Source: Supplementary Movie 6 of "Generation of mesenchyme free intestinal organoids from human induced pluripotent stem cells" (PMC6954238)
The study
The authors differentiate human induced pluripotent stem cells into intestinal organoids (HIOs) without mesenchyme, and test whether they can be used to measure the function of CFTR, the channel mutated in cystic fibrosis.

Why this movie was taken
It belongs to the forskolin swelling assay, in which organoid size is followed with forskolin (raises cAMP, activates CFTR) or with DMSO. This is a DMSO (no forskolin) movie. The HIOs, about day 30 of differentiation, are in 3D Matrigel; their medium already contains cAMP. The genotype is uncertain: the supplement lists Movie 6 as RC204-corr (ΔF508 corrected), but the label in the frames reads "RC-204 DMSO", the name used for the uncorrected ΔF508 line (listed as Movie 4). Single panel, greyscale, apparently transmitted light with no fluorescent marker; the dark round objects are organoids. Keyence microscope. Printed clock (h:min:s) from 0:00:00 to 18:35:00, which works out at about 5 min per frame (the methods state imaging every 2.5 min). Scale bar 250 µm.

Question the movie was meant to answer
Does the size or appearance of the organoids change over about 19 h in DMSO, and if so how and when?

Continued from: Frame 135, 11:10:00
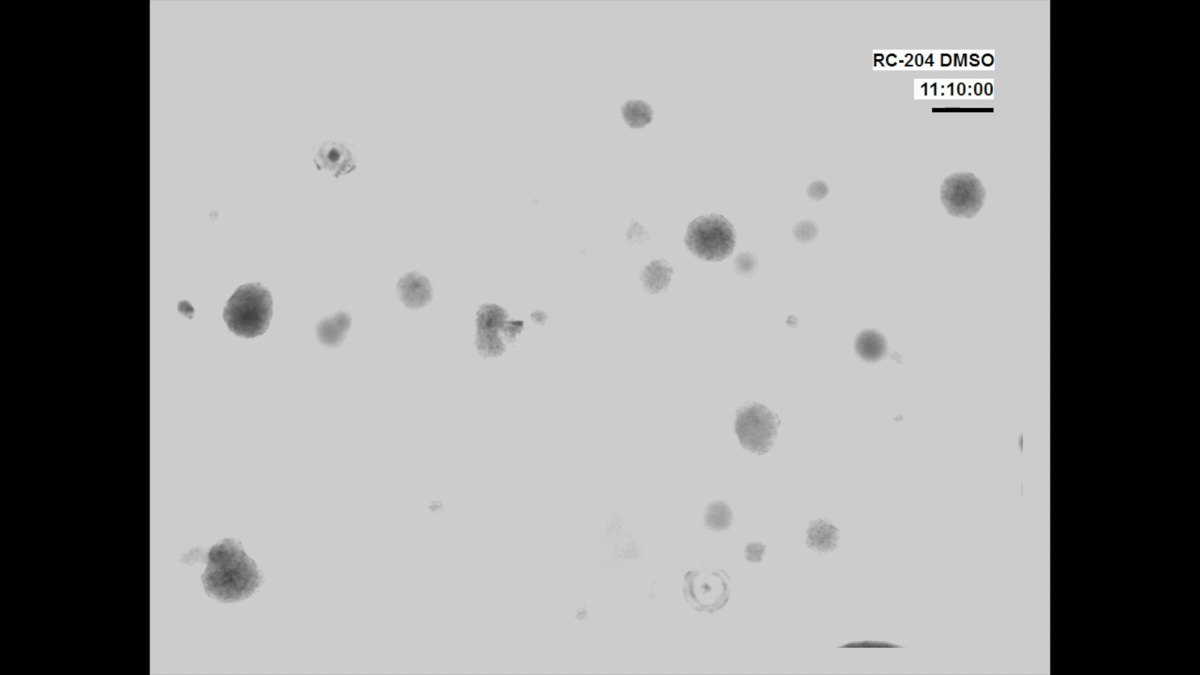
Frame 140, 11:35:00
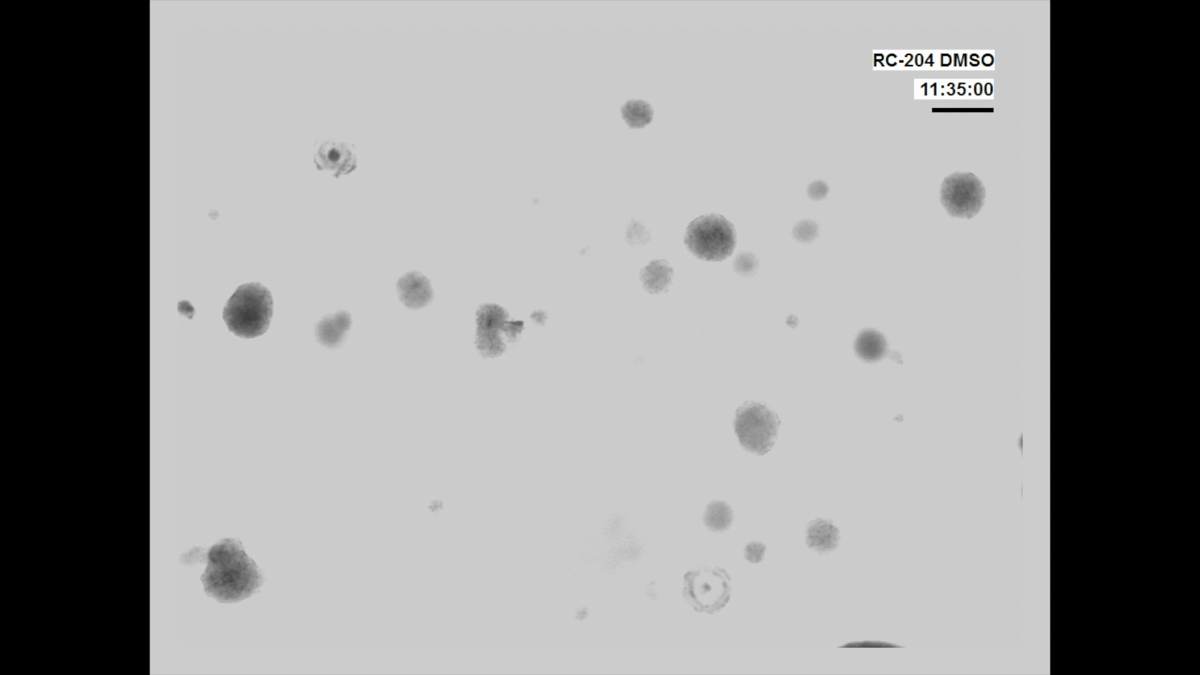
The compact organoids do not visibly change volume over these 25 minutes: they keep their diameters and stay dense to the edge. The two-lobed body and its bar-shaped clump stay attached and the same size, so there is no sign of net secretion, absorption or shedding there.

The organoid with the paler interior again shows more of its rim along the side that looked open at 11:10, while its small central body stays put. Most other organoids regain contrast at the same moment, so an imaging shift is likelier than cells resealing a wall. This supports the reading that the gap was a thin or faint stretch of wall and makes a true breach less likely. With its rim clear again, the organoid measures about 3% wider than at 10:30, near 204–206 µm. Part of that comes from the returning contrast, but it fits a wall still being carried slowly outward, by fluid or by growth.

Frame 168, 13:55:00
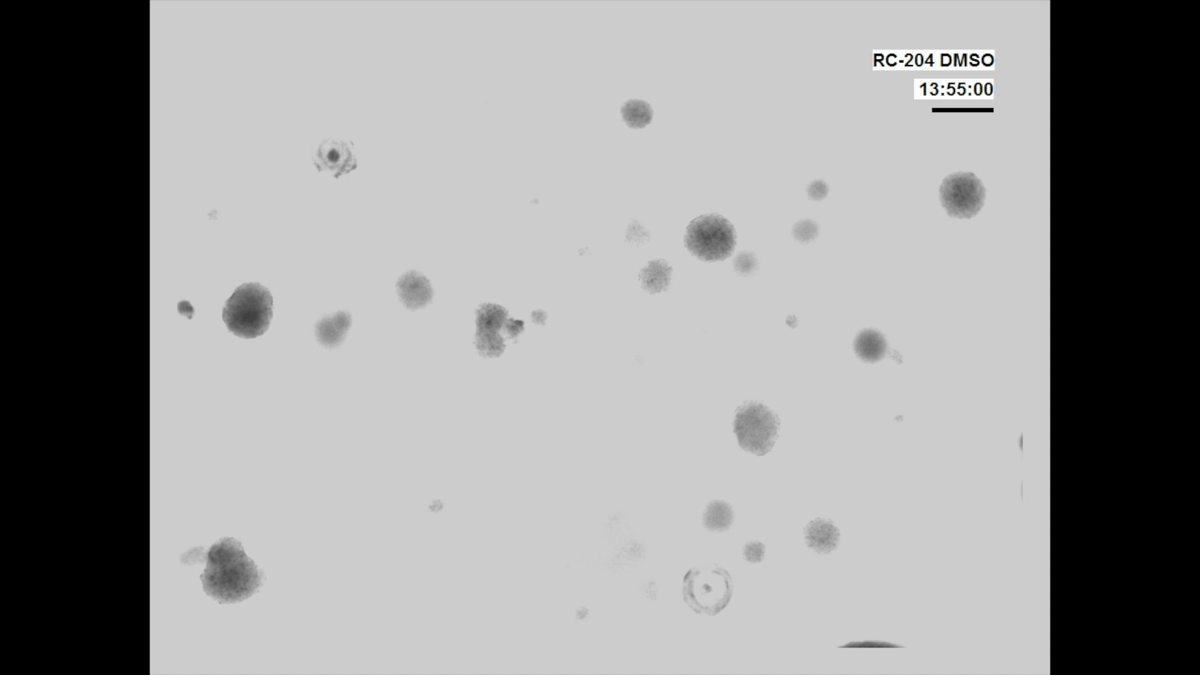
The organoid with the paler interior goes on enlarging its lumen. Its clear space grows by about half in a little over two hours, while the outer diameter rises only about 3%, to roughly 210 µm, and the rim becomes rounder and more continuous. A lumen that expands within a closed wall, around a central body that stays put, fits slow accumulation of fluid, though cells leaving or clearing from the inner face of the wall would also enlarge it. The continuous rim makes a true breach at 11:10 unlikely. The dense-core organoid's halo spreads by about 3% as well.

The compact organoids stay dense to the edge and open no visible lumen. They gain 1% or less here, but are 7–10% wider than at 0:35, so their slow enlargement continues without any late, rapid swelling.

The clump beside the two-lobed body remodels. Its straight dark bar gives way to a rounder mass with a dark core, mostly late in the interval, and a pale patch is now visible between it and the body. Loosely held or dying cells may be rounding up or turning within the clump; it stays attached, so this is not clear shedding.

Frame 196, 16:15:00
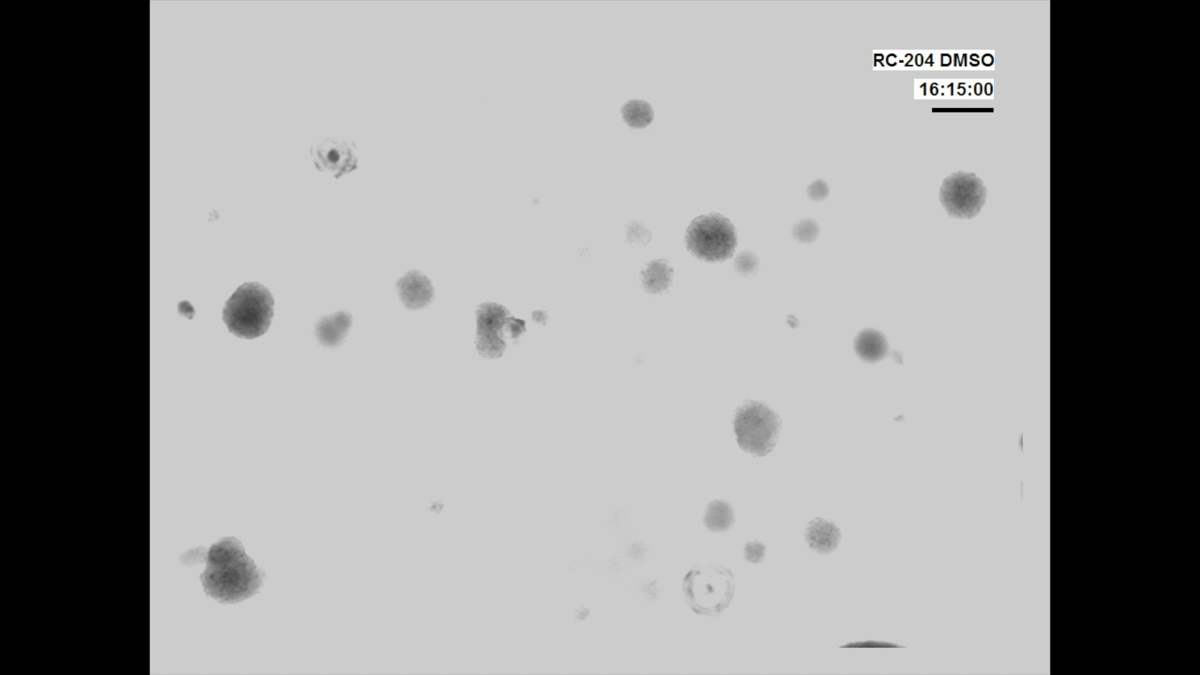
The two organoids with pale zones keep widening. The one with the paler interior gains about 4%, to roughly 220 µm, its clear space grows and its rim becomes fainter around the small central body. The halo around the dense-core organoid spreads by a further 3–4% as its core keeps its size. Slow fluid accumulation, perhaps sustained by cAMP in the medium, could stretch a wall this way; loosening of cells around a dead or shed core would also fit. Most other faint organoids hold or gain contrast meanwhile, so a shared focus drift does not explain it.

The compact organoids stay dense to the edge and open no clear lumen. They widen by another 1–2%, and are now 7–11% wider than at 0:35, so they enlarge gradually rather than swelling in a delayed burst.

The clump beside the two-lobed body turns its dark cap outward and becomes more angular, and the pale patch between cap and body enlarges and gains a rounded edge. The clump remains attached, so this could be a small cavity forming among its cells, or loosely held cells parting; the movie cannot tell which.

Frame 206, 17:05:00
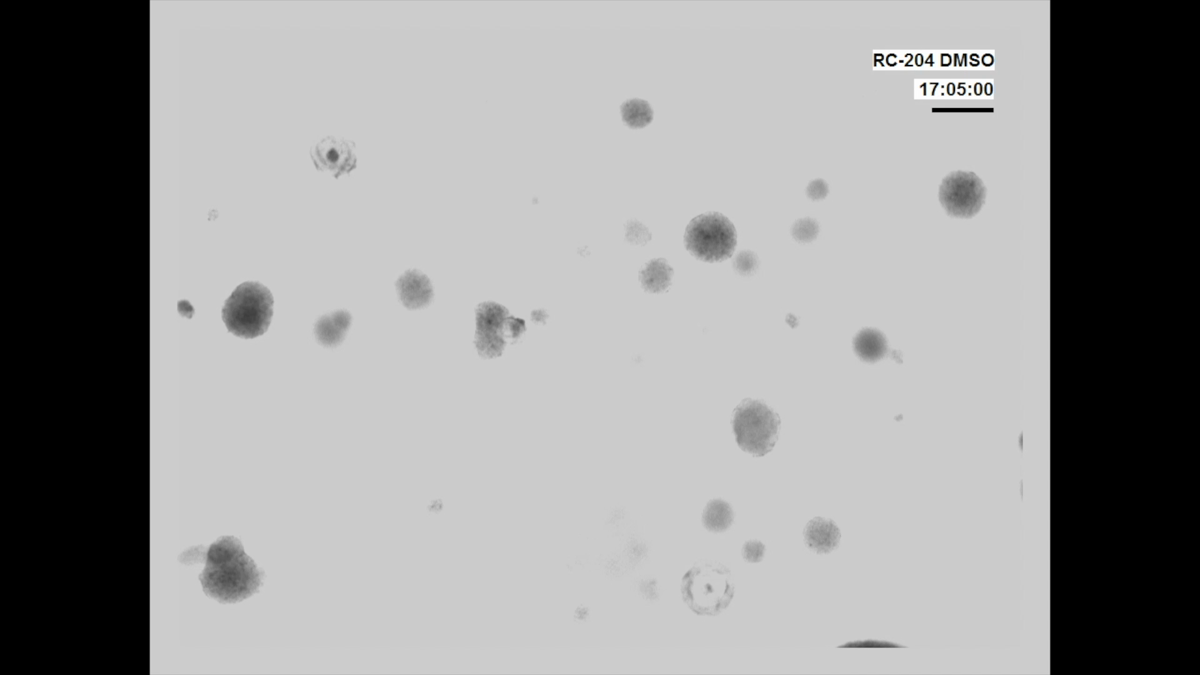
The epithelium changes little over these 50 minutes. The compact organoids keep their diameters within 1% and stay dense to the edge, so basal secretion, if present, is still not inflating them visibly at seventeen hours.

The organoid with the paler interior is at most 1–2% wider, its central body stays in place and its rim becomes slightly easier to see; the dense-core organoid's halo spreads by a similar small amount. At the earlier pace only about 3–4 µm would be gained here, so this fits continued slow widening but cannot by itself establish it.

The clump beside the two-lobed body keeps the pale patch already present at 16:15, and a rounded outline around patch and dark part becomes clearer, so its cells may be closing around a small cavity. It stays attached. In the paired faint organoid and the large one with a rounded bud, the boundary between lobes looks sharper. The cells could be tightening within each lobe, but with overall sizes unchanged, a small focus shift explains both at least as well.

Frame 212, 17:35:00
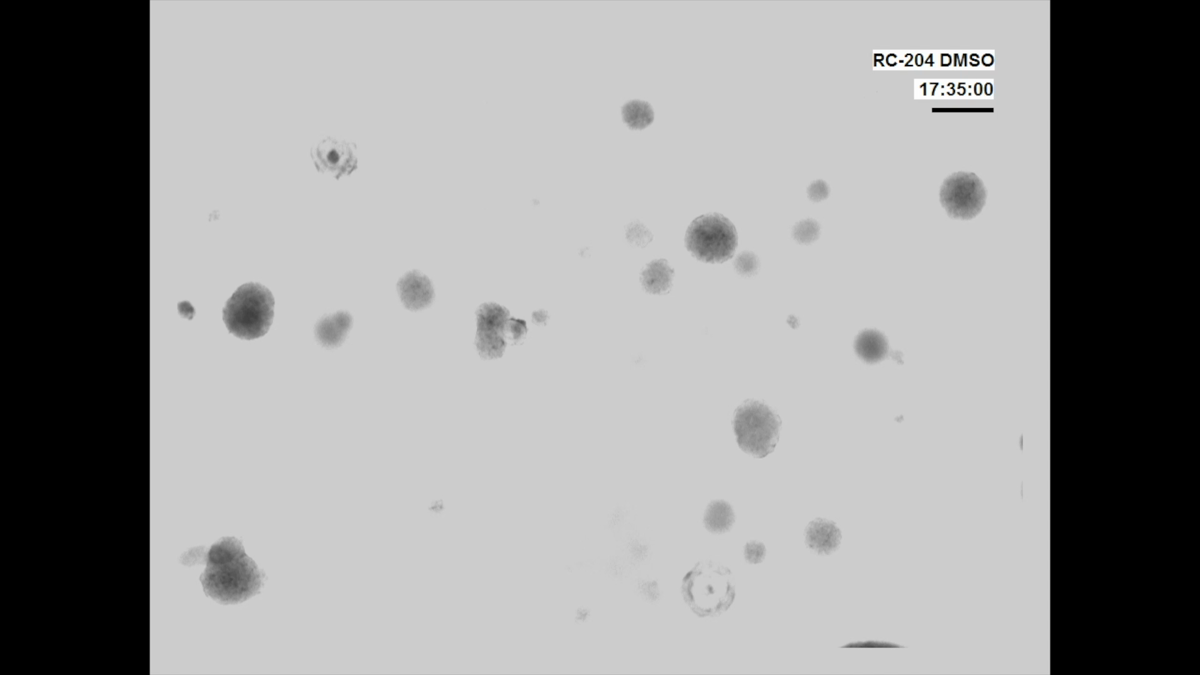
The epithelium does not visibly swell or shrink over these 30 minutes. The compact organoids keep their diameters and stay dense to the edge, and the whole field shifts very slightly together, which is stage or gel drift rather than cell migration.

The organoid with the paler interior keeps its small central body and gains no more than about 1% in width, and the dense-core organoid's halo holds. Half an hour is too short to show the slow widening seen over the preceding hours, so this pause is no evidence against it. The clump beside the two-lobed body stays attached, with its pale patch and rounded outline still present, so its rearrangement is slow at this point and sheds nothing visible.

The boundary between lobes in the paired faint organoid softens again while its size holds. That weakens my 17:05 suggestion that cells were tightening within each lobe, and favours focus.

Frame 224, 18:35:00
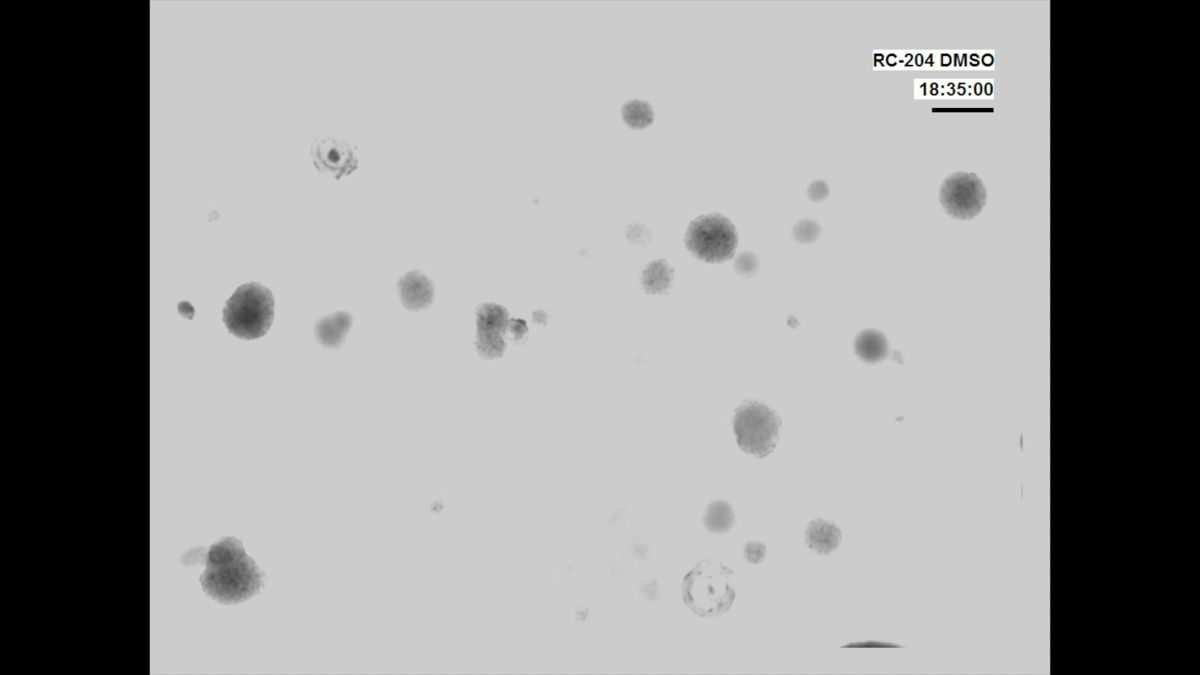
The epithelium ends the movie larger than it began. In the last hour the compact organoids gain about 1% and stay dense to the edge, and the organoid with the paler interior widens by about 2%, to roughly 230 µm, with small dark specks now near the inner side of its wall, perhaps shed cells. The dense-core organoid's halo is about the same.

The clump beside the two-lobed body still has its dark cap and pale patch inside a rounded outline and remains attached, with no visible shedding.

Over nearly nineteen hours in DMSO, then, these organoids show no rapid swelling but enlarge slowly. The compact ones widen by 8–12%, about 25–40% in volume if they stay spherical, without opening a lumen; the pale-centred one widens by 35–40%, nearly all after about four hours, as its interior clears. Cell growth and division could explain the first, and slow fluid accumulation in a lumen the second, but neither is reported directly here. If these are the uncorrected ΔF508 cells named on the label, CFTR is an unlikely driver, and only comparison with forskolin could reveal CFTR function.

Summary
These organoids are balls of human intestinal epithelium. Where CFTR works, cAMP opens it, chloride and water enter the lumen, and trapped fluid stretches the wall. In DMSO, most organoids stay dense and none swells fast, but nearly all enlarge slowly. Compact organoids widen by 8–12% over 18.6 h. Fainter ones appear to widen by 19–28%, of which part is contrast gained in the first hours; after 3:45 they gain about 14–22%. The pale-centred organoid holds at 160–170 µm for about four hours, then widens steadily to about 177 µm at 6:15, 198 µm at 10:30, 210 µm at 13:55 and 230 µm at 18:35, while a clear lumen opens around a small central body. The dense-core organoid's halo spreads by about a quarter, also mainly after the first few hours. The clump beside the two-lobed body becomes a rounded structure with a dark cap and a pale patch. One blurred triangular mass instead fades and separates into faint patches.

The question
Yes: the organoids enlarge, slowly and unevenly. There is no rapid response in the first 35 minutes. Compact organoids drift upward gradually and open no clear lumen; the pale-centred one starts at about 4–5 h and then gains roughly 4–5 µm per hour. The movie answers whether and when, but only partly how. Growth, cAMP-supported secretion and loosening of the wall are not separable here, and soft edges limit small measurements, though focus poorly explains a wall that moves outward for fourteen hours. On genotype, the printed labels and the supplement list are swapped in all four RC204 movies. The forskolin movie labelled corrected contains large cysts that swell, and the one labelled RC204 contains mostly dense organoids that do not inflate, as expected for ΔF508 (iPSC-derived CF organoids elsewhere also lack forskolin swelling, PMC8699884). So this is probably the uncorrected line. The movie itself does not measure CFTR.

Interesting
First, enlargement depends on organoid structure: the pale-centred organoid widens by 35–40%, about 2.5-fold in volume if spherical, compact ones by about a tenth. An existing lumen may let slow secretion accumulate. If the cells are uncorrected ΔF508, that secretion may be residual CFTR or another route. I am confident of the difference, and only moderately of the fluid explanation. CFTR inhibition, medium without cAMP, and confocal imaging of lumen volume would test it.

Second, compact organoids enlarge without a visible lumen. A rise of 8–12% in diameter means about 25–40% in volume, which could be cell growth or division, or hidden fluid. For the swelling assay, this slow background matters: late size gain need not be CFTR, whereas an early forskolin response would stand out against it. EdU labelling, nuclear counts and z-stacks, with and without proliferation blockers, would distinguish these.

Third, the clump beside the two-lobed body is reshaped repeatedly: from jagged wedge to rounded spot, then a flat bar, then, from about 13 h, a rounded outline around a pale patch. It could be a small epithelial cyst forming beside dead cells, or a dying clump loosening. The shape changes are clear; their meaning is uncertain. Live imaging with a death dye, then ZO-1 and apical-marker staining, could decide.

